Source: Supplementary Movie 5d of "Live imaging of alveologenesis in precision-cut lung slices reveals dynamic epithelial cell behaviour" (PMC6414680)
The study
The authors keep 300 µm precision-cut lung slices from young C57BL/6 mice alive in culture and film them for many hours, to watch how cells behave while alveoli, the gas-exchange sacs, are forming after birth.

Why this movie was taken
It is an enlarged view of one area of a longer, wider-field recording (Movie 5a) of a slice from a postnatal day 3 mouse, with no inhibitor. Green is EpCAM-FITC, an antibody marking the surface of epithelial cells; magenta is SiR-DNA, marking the nuclei of all cells, so magenta nuclei without green around them may belong to other cell types. It is a single panel, apparently a 3D volume view of deconvolved widefield z-stacks (11 planes, 1 µm apart), taken every 15 min. The clock (h:min:s) runs from 0:00:00 to 12:45:00. The box is about 130 × 55 × 10 µm, with axes in µm. No structures are labelled in the frames shown.

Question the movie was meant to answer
What do the epithelial cells in this area do over about 13 h, and does their position relative to one another change?

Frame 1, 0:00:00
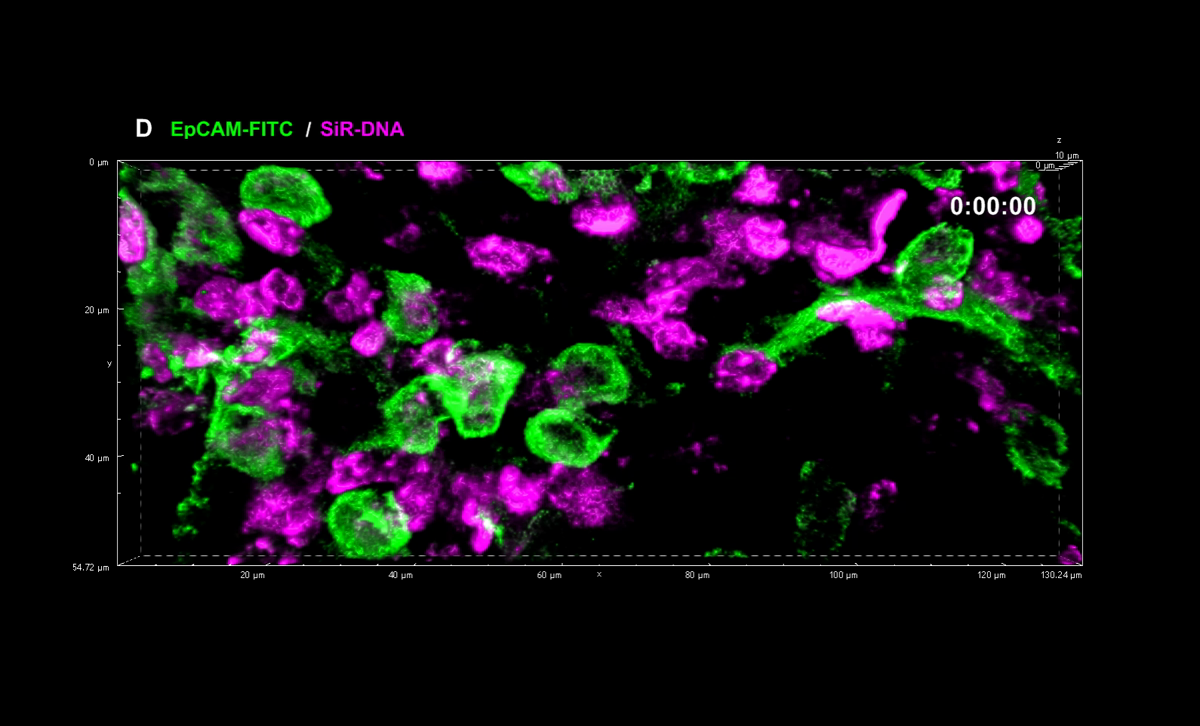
This is a living piece of postnatal day 3 mouse lung, just as wide saccules start to be divided into alveoli. Their walls carry an epithelium of thin, spread type I cells, the gas-exchange surface, and compact type II cells, which make surfactant and can give rise to type I cells. Beneath lie fibroblasts, myofibroblasts and capillary endothelium. In the usual account, myofibroblasts and elastin raise septa that subdivide the saccules; how far epithelial cells themselves move is less clear, and following them for 13 h, without inhibitor, tests that.

At the start the epithelium shows two arrangements. Compact cells, roughly 10 µm across and outlined by surface EpCAM, lie singly or in small groups; their shape suggests type II cells, though EpCAM alone cannot prove it. Elsewhere, EpCAM-positive epithelium stretches as a thin arched strand over about 45 µm, with a rounded epithelial cell against it. The strand is probably wall-lining epithelium seen edge-on, but whether it is one cell or several is unclear. Many nuclei lack an EpCAM outline, including a sharply bent one near the strand, and probably belong to stromal, endothelial or immune cells. The dark gaps may be airspace, or unlabelled matrix and cytoplasm. Movement cannot be judged yet.

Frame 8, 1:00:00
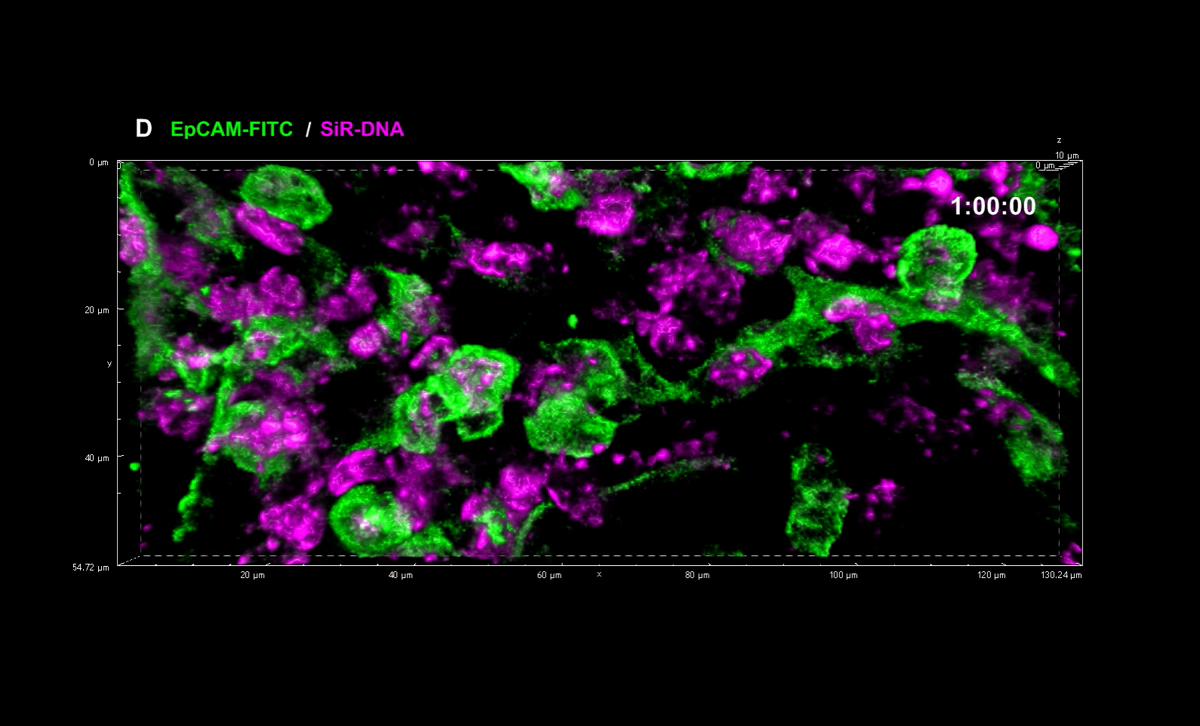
Over this hour the epithelium changes shape more than it changes place. The thin EpCAM-positive strand broadens steadily into a sheet, with a pointed extension on one side and a ragged, fainter margin on the other, while the nuclei lying along it barely shift. That fits a flat, probably type I-like cell spreading or tilting into view. New thin EpCAM-positive processes also appear between the strand and the compact cells. A fine line about 30 µm long lights up along the border of the dark gap, from one end to the other by 0:45 apart from a faint middle stretch, so it is probably an existing wall-lining sheet becoming stained or tilting into view and not a tip growing outward. A separate, initially faint cell in the gap becomes clearer over the same period, which also fits continuing antibody binding.

The compact cells keep their neighbours; two that were stacked with a narrow gap now press together or overlap, a shift of only 1–2 µm. The bent nucleus loses its long arm within 15 min, then narrows at a waist and becomes compact, but its main body stays within about 1 µm. Many cells change most in that first interval, so a small focal shift or a second nucleus leaving the volume could explain the lost arm, and a motile leukocyte is only one possibility.

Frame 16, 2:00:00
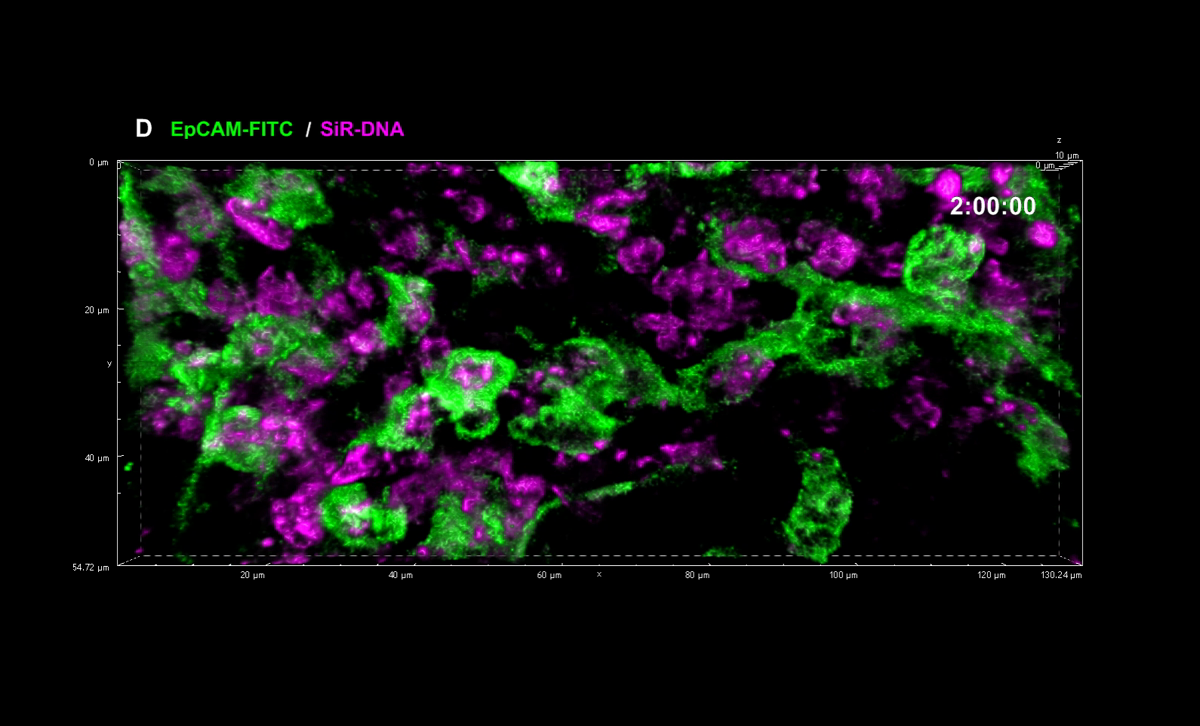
The epithelium is becoming more continuous while its compact cells stay with the same neighbours. The thin EpCAM-positive process between the strand and the paired compact cells thickens step by step, until by 2:00 epithelial surface runs almost unbroken from one to the other. Beside the strand's pointed end, an EpCAM-positive band first lines the underside of a neighbouring nucleus, then band and point approach each other and largely close the gap by 2:00. Flat epithelial cells probably extend thin sheets over the wall here, though overlap in depth could mimic contact.

The compact cells remodel their surfaces nearly in place. Beneath one, an angular EpCAM-rimmed pocket about 5 µm wide rounds into a ring with no clear DNA signal, perhaps a bleb or the edge of another cell. The rounded cell below that group becomes notched and two-lobed between 1:15 and 1:45; its DNA shows no clear mitotic figure, so division is not supported. Its nucleus and one edge have begun to shift, by 1–2 µm, toward the epithelium on the lower left, the first hint that this cell may be moving. An EpCAM-positive surface also widens beside it. Several cells change between rim and face views, so a slight focal shift may contribute.

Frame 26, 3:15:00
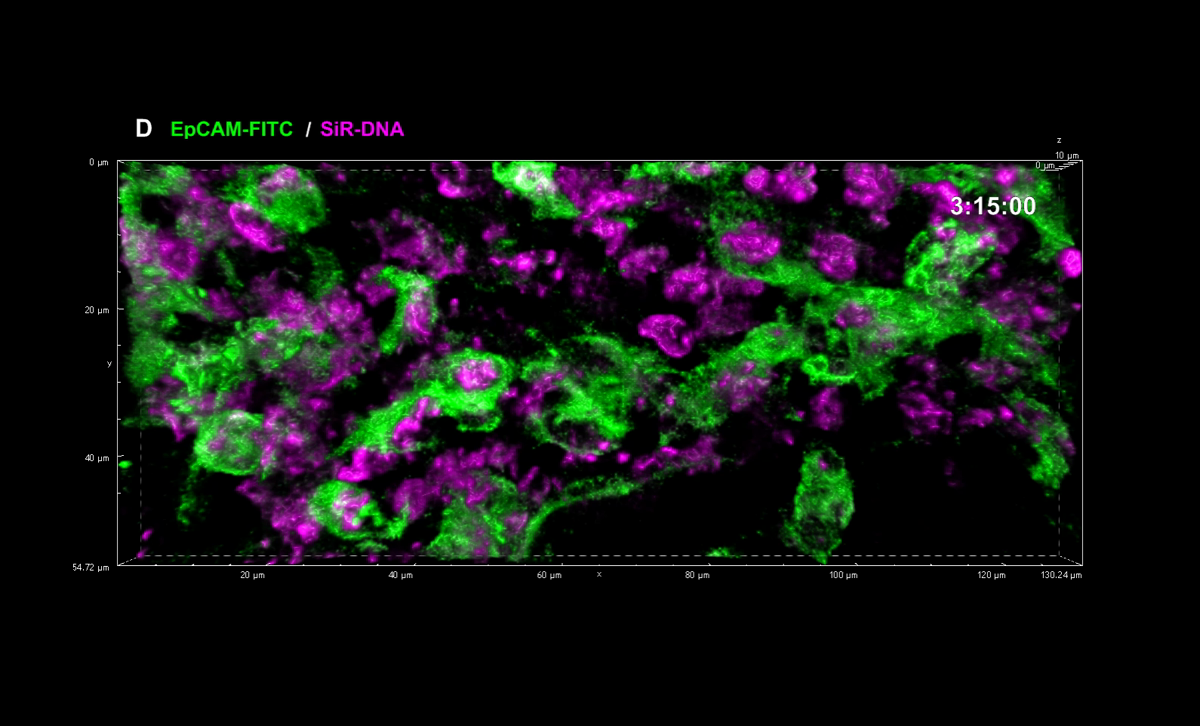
The epithelium keeps reshaping, and two compact cells begin to lean out of their places. The flat sheet continues to widen beneath the rounded cell, while the bridge toward the compact group becomes thin and granular from 2:15. The continuity I described at 2:00 was therefore transient, or partly overlap in depth. Where the sheet borders a gap, a small EpCAM-rimmed loop appears by 2:45 and persists, probably a membrane fold or protrusion.

In the compact group, the ring beneath one cell flattens to a lip as the EpCAM surface merges with its lower neighbour into one oblique band. That neighbour draws out a tapering front toward the lower-left epithelium, and the front has advanced 1–2 µm since 2:00. The two-lobed cell below moves the same way by a similar amount, its nucleus staying in the leading lobe while the other lobe thins behind it. Steady advance with a leading and a trailing end suggests crawling. Another epithelial cell rounds up as its long process fades, while the fine process along the dark gap becomes more continuous.

Among nuclei without EpCAM outlines, one emerges from a cluster as a compact, indented nucleus, and a small round one jumps about 3 µm and partly returns, then jumps again by 3:15, jostling around one spot. Neither cell is identified.

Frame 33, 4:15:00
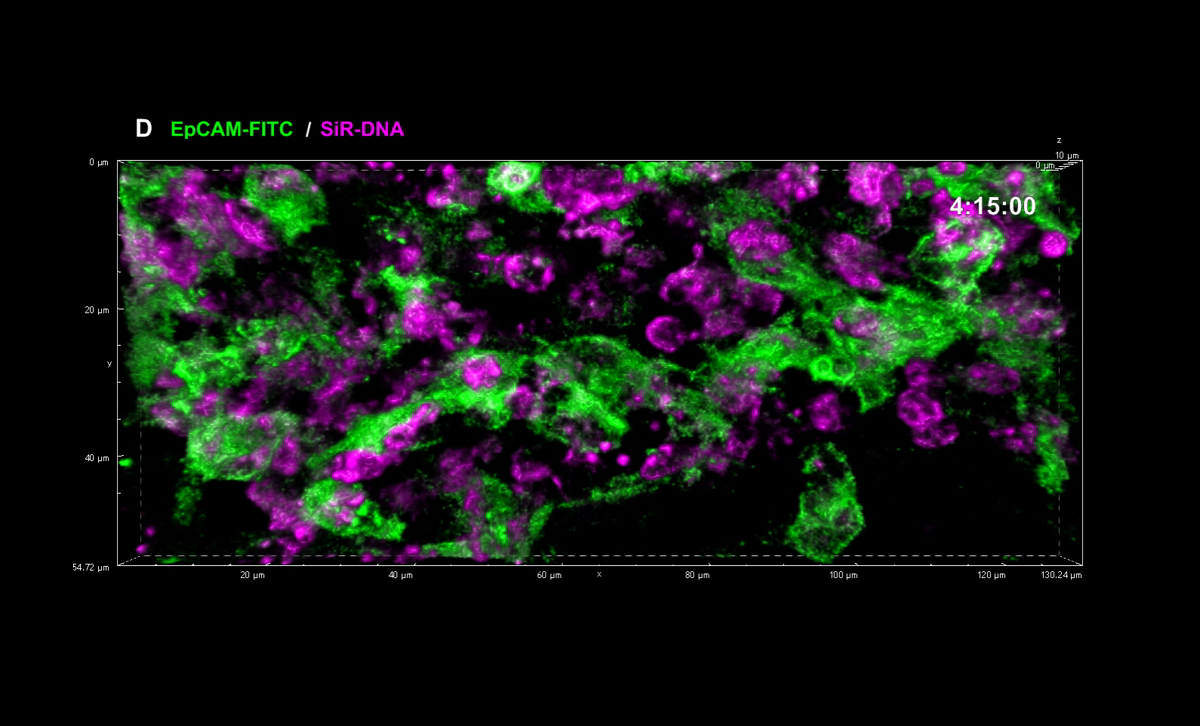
The epithelium is regaining contacts while most cells stay in place and two keep advancing. The central compact cell's surface draws out into a continuous EpCAM-positive arch by 4:00, reaching back toward the flat sheet, so the broken bridge is partly restored. At the sheet's other end the rounded cell does the reverse: its broad base narrows to a stalk by 4:00 as its body edges away by 1–2 µm. Repeated making and loosening of contacts suggests actin-driven protrusion, although overlap in depth could still mimic contact.

The oblique band's tapered front and the two-lobed cell both move a further 1 µm or so toward the lower-left epithelium, the trailing lobe of the latter breaking into bright EpCAM-rich specks that stay where they are. From the opposite side, the rounded cell below the upper-left group widens toward them by several micrometres, mainly between 3:45 and 4:00, narrowing the dark space between. A cell at the edge of the volume contracts into a bright ring without visible mitotic chromosomes. The sheet's small loop closes into a ring, and the fine process along the gap loses its curved link to its neighbour, through retraction or a shift in depth.

Among nuclei without EpCAM outlines, the indented one rounds up, and the small one elongates and returns 2–3 µm, so it has hardly travelled.

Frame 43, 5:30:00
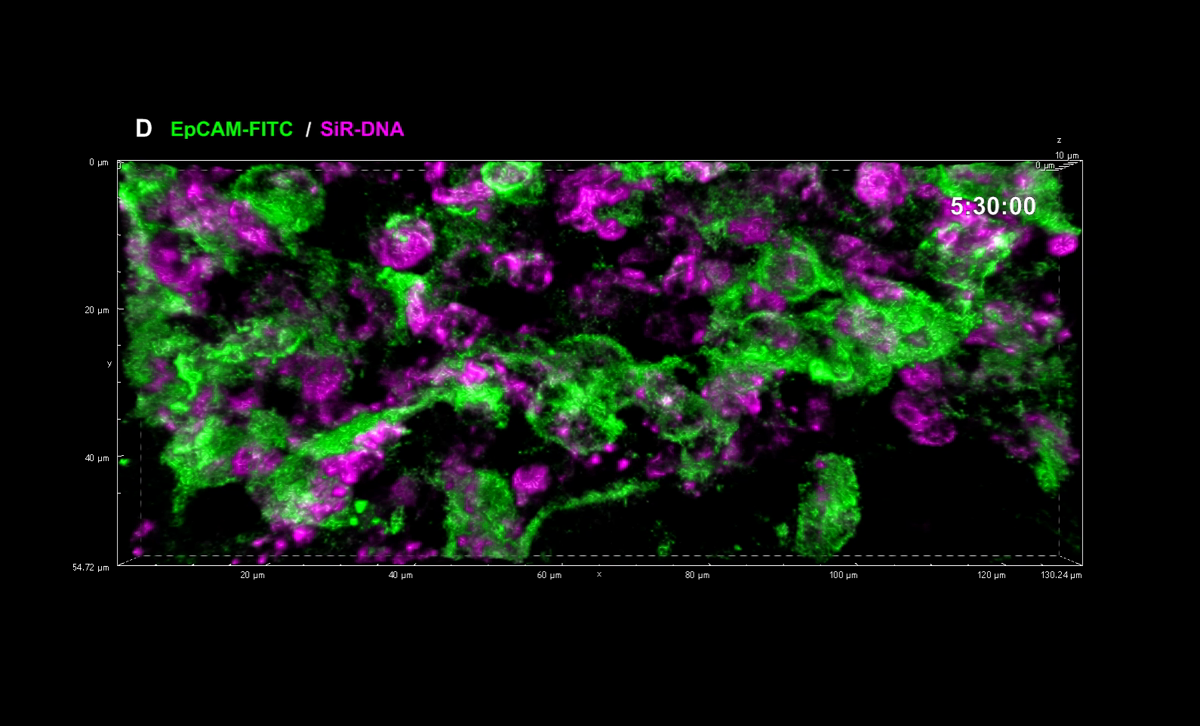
Epithelial cells at lower left are converging. The two-lobed cell moves about 2 µm farther, mostly its nucleus and front, leaving its bright specks behind, and by 5:15–5:30 EpCAM-positive surface fills the formerly dark space between it and the group above. The oblique band's nucleus and cell body also slide away from the central compact cell, 2–3 µm since 4:15, so the band behind them thins. Nearby cells hold their positions, so this looks like directed crawling and not drift.

At the sheet, spread shapes give way to more compact ones. Within the EpCAM-positive process joining it to a neighbouring nucleus, a rim appears by 4:30, closes around a nucleus by 5:15 and shows its face by 5:30. The older nucleus persists beside it, dimmer and within 1–2 µm of its place, so this is probably a second cell rounding up or rising from depth. The sheet withdraws its pointed process by about 5:00, its loop merges into the margin and its edge becomes rounded, as cortical actomyosin contraction might produce.

The isolated cell in the gap closes its open end and narrows, and the fine process along the gap rejoins its neighbour. Elsewhere, a large round nucleus with only patches of EpCAM emerges against an epithelial process, while two unrimmed nuclei near the sheet fade, consistent with leaving the volume.

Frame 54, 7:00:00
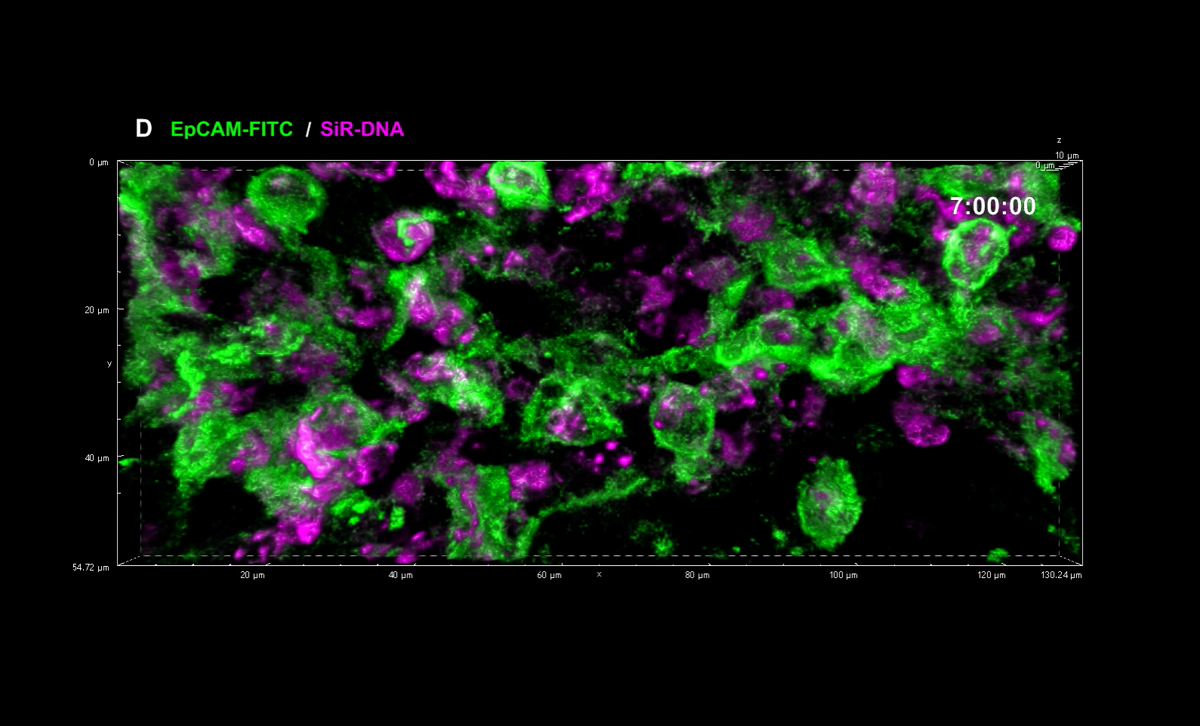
Epithelial cells now change neighbours. The cell in the oblique band keeps sliding toward the lower-left epithelium; its nucleus has shifted about 7 µm since 1:00 while the central cell's stayed put. The link behind it thins to a thread, breaks between 6:15 and 6:30, and the cell draws in its ends to become a broad, rounded EpCAM-covered cell lying against the lower-left group. It has therefore left one neighbour for another, in a sequence that fits crawling, release of a trailing adhesion and contraction. The formerly two-lobed cell moves another 2 µm into the same group. A bright, curved, unrimmed nucleus appears abruptly against the rounded cell at 6:30.

In the central group, the cell nearest the sheet gains a closed EpCAM rim by 6:00 and draws together; by 7:00 dark gaps separate it and the middle cell, while the arch above them flattens into a thin, patchy link to the sheet. The stalked cell beyond the sheet also becomes a bright ring by 7:00.

The sheet now shows rims around separate nuclei, so my single type I-like cell reading looks doubtful; it probably includes several cells.

Among unrimmed nuclei, one stretches from a cluster by 6:00, separates by 6:15 and is gone by 6:45, as a motile cell leaving the volume might.

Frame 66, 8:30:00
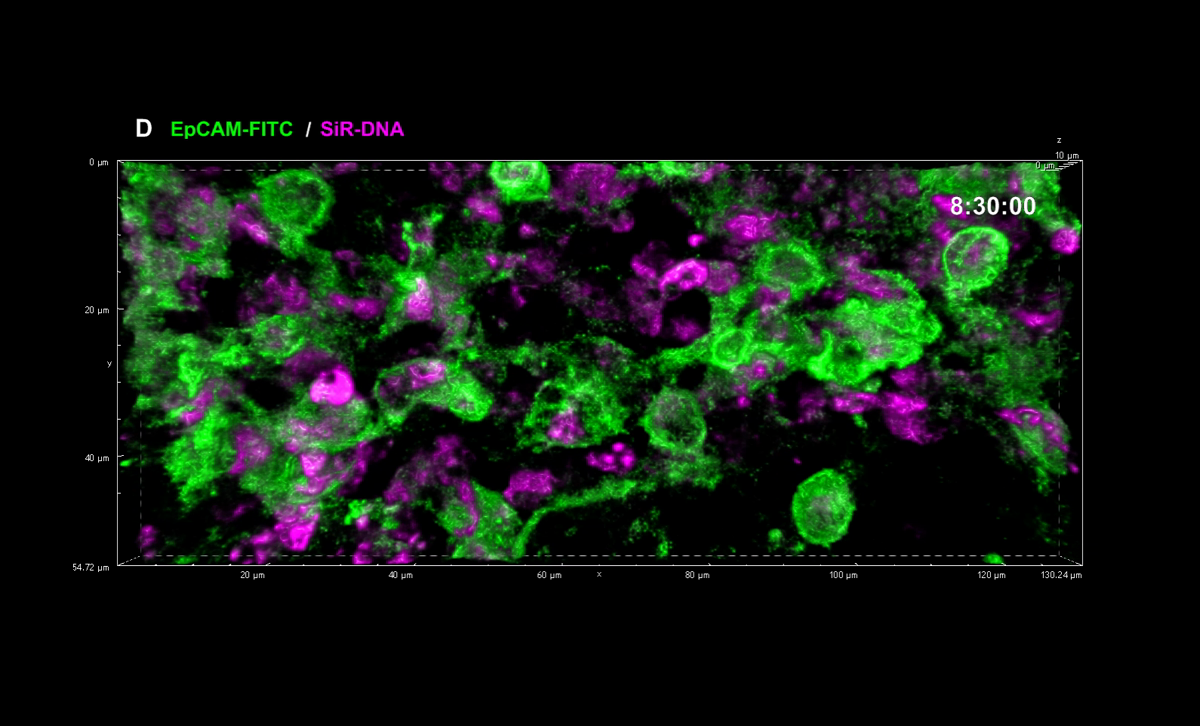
The epithelium is both condensing and reconnecting. The former sheet resolves into separate groups: at its far end the cells draw into a dense, rounded, EpCAM-rich mass whose area shrinks by roughly a sixth, a dark gap opens beside it by about 8:15, and a small closed rim forms in the nearer part. The adjoining cell's pointed process toward the mass shortens as that cell rounds. Cortical contraction and stronger cell-cell adhesion could drive this, though depth shifts may contribute. Meanwhile the lower-left group reaches its largest EpCAM-covered area near 7:30, its newcomers settling among it. The central compact cell grows an arched extension that by 8:00 touches this group again and holds, so the contact broken after 6:15 is partly remade although the cells remain in different groups.

Two bright, unrimmed nuclei arrive abruptly: one trails a tail at 8:00, then curls into a loop; another is a ring at 8:15 and compact at 8:30. In mice, ring-shaped nuclei have been described in immature neutrophils and related myeloid cells (PMC3478162), which strengthens the leukocyte interpretation. A cluster of small DNA spheres stays in place while tightening, possibly a dying cell's fragmented nucleus.

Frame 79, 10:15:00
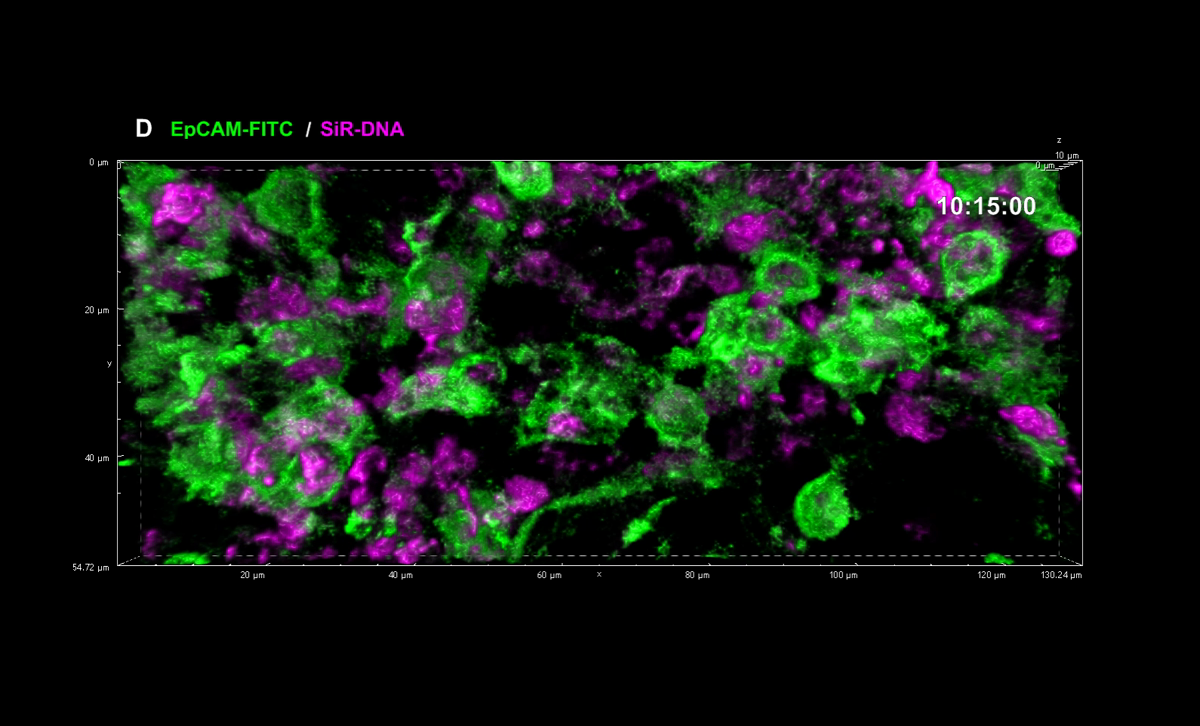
The epithelium keeps trading long, thin links for compact cells in contact with close neighbours. The former sheet's nearer part loses its small closed rim by 9:15, fills in as a broad EpCAM-covered surface, and by 10:15 shows rims around nuclei, while its process toward the central group withdraws to a stub after 9:15. The dense mass stops tightening: the arched edge over its elongated nucleus fades by 9:30, a round pocket at its base closes, and its margin roughens. Actomyosin contraction and membrane folding could do this, though depth shifts may contribute. The isolated cell grows a pointed tip but barely travels, and the central cell's arched link to the lower-left group is gone by 10:15.

At lower left, the cells that came together earlier now share an outline. A bright nucleus appears among them between 9:30 and 9:45, and by 10:15 a large rounded EpCAM outline surrounds several nuclei, as cells drawing tightly together would produce, although some may have risen from depth.

Both bright myeloid-like nuclei fade by 9:15, one after flattening. The DNA spheres also vanish by 9:15, consistent with clearance of a dead cell or drift, while a bright, unrimmed rod-shaped nucleus enters and spreads.

